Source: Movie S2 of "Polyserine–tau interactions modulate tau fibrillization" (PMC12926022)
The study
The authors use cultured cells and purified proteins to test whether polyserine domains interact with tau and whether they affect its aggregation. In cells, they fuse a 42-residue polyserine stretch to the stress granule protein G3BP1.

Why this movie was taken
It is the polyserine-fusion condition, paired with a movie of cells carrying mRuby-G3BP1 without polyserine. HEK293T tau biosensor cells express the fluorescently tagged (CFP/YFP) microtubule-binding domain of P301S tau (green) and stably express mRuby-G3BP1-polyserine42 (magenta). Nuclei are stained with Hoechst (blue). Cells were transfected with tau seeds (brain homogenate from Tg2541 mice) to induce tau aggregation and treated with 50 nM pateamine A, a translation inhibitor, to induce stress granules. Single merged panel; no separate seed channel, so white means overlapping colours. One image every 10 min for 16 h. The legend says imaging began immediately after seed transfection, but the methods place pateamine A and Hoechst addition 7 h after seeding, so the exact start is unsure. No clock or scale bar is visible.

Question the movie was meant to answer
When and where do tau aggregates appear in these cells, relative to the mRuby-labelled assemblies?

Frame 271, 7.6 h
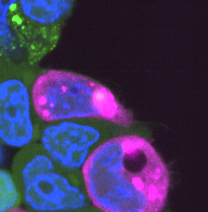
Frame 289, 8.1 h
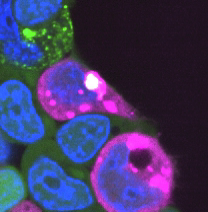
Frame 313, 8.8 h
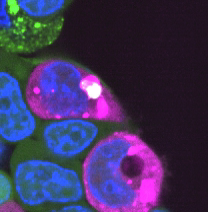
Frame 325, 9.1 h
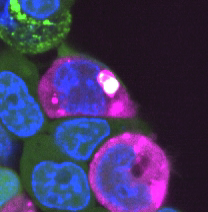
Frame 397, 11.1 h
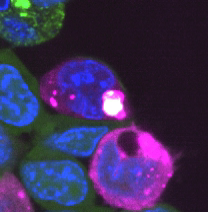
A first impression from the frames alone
Dispersed G3BP1-polyserine falls as tau consolidates, first in the upper cell and later in the lower. Frames: dispersed mRuby in the upper cell is bright near 7.6 h and much dimmer by 11.1 h, during growth of the tau mass, while the lower cell stays bright in the same images. The lower cytoplasm looks dimmer near 15.5 to 16.0 h as its tau patch becomes dense. Inference: growing tau may draw polyserine-G3BP1 into a less exchangeable pool, so the interaction would run both ways and could deplete a stress-granule protein. Protein loss without resupply under translation inhibition, cell shape or focus could contribute. The staggered timing argues against uniform bleaching.

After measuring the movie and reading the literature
One tau-filled cell partly loses free polyserine-G3BP1
In one of two cells the loose polyserine-tagged stress-granule protein dimmed by about 30% and its separate granules vanished as a tau clump matured, but the second cell did not dim as claimed, and the movie cannot show that tau drew the protein in.

The claim is that growing tau draws down the loose polyserine-G3BP1 in two cells, one after the other. It holds in 1 of 2. The tests that would establish the cause cannot be run here: the tau-containing body is clipped at display maximum, so its gain in mRuby is invisible, and there is no bleaching-recovery experiment and no unseeded polyserine movie.

In the upper cell, rim mRuby fell from about 74 to 52 units, some 30%, between roughly 9 and 11 h, and the signal over the nucleus fell with it. The fall survives matched outline area, steady focus and any plausible correction for green bleed. In the lower cell the claimed late fall is absent: 67 units at 13-14.5 h, 72 at 15-16 h. It looks dimmer because a dark vacuole moves and the section changes. A third mRuby cell with no tau detected does not show a sustained fall either, so uniform bleaching is not the answer.

Several results go against a simple tau sink. The upper cell's dispersed signal rose from 46 to 74 during most of tau growth and recovered slightly to 58 while tau still grew; the two oppose each other for only about 3 h. There is no clear net depletion over the movie. In Movie S8, without polyserine, an estimate of dispersed signal also falls, 24 to 16, although seed colour may contribute. Movie S7, the other polyserine movie, is unreadable for this purpose.

Two things favour consolidation. The upper cell's separate granules drop from 221 to 34 px and then to none in the same window, and one takes on tau and is no longer separate. The lower cell keeps granules, though its own also decline late. In Movie S1, without polyserine, the tau-bearing cell keeps tau-free granules and its dispersed signal shows no sustained fall.

I put transfer into the body at about 40% as a main cause of this one cell's dimming; cell-specific protein loss and a change of thickness remain serious rivals. Reduced exchange and loss of stress-granule function are untested.

The source reports enrichment and colocalization; PMC9934293 already proposed sequestration of polyserine proteins by tau. Only the time course of the remaining pool, in one cell, is left as new. Fig. S2A stamps suggest 5-min spacing, so durations may be halved.

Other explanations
1. Cell-specific protein loss without resupply, or a failing cell: about 30%. For: translation is blocked; bystander green drifts 67 to 46; S8 declines without polyserine. Against: two other mRuby cells in the same movie hold their level; the signal plateaus after 11 h.
2. Thickness, rounding or section change: about 25%. For: the earlier rise accompanies a shrinking outline (4966 to 4171 px; Spearman -0.61), and signal over the nucleus moves with it. Against: area-matched values still fall 73 to 51 with steady sharpness. Cell height is unknown.
3. Condensation into mRuby granules without tau: about 5%. Against: separate granules shrink in the same window.
4. Uniform bleaching: very unlikely; neighbours in the same images do not fall.
5. Green bleed: rejected as the main cause; the fall persists at coefficients 0-0.45.
Lower cell: vacuole and section change suffice for the dimmer look.

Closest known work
Nearest opened: PMC9934293 (passages). Polyserine recruits SRRM2/PNN to tau aggregates; the Discussion proposes sequestration with loss of function; mRuby-G3BP1 granules stay mostly independent of tau under PatA. Left as new: only that, in one cell, the dispersed pool and separate granules of an engineered G3BP1-polyserine fall while tau matures.
PMC12926022 (source, opened): enrichment and persistent colocalization; the remaining pool is not described in what I read.
PMC9363381 (opened, passages): TIA1 and TDP-43 sequestered in ATXN7 aggregates, G3BP1 not, soluble levels not reduced; a caution against equating recruitment with depletion.
PMC12642510 (opened, passages): aggregates and stress granules compete for chaperones in yeast; different mechanism.
Listings only, not opened: PMC10023653 (TDP-43 aggregates sequester free TDP-43); PMC4344486 (FRAP: G3BP1 only transiently associates with stress granules).

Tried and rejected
Lower-cell whole-cytoplasm median: included the vacuole. Section-total mRuby as mass balance: clipped. Outline area as full cause: not supported at matched area. Green bleed as cause: fall survives coefficients 0-0.45. S7 as repeat: red 40 to 16 with green 77 to 19, inseparable. S8 as clean negative control: dispersed estimate falls 24 to 16, with tau area and separate magenta area fluctuating; seeds, several cells and colour overlap limit it. S1: tau-bearing cell ring 75th percentile 29-30 before, 32-40 after; the ring median dipped to 15-23 at times before ending at 25-32. Correlation as proof: sign reverses.

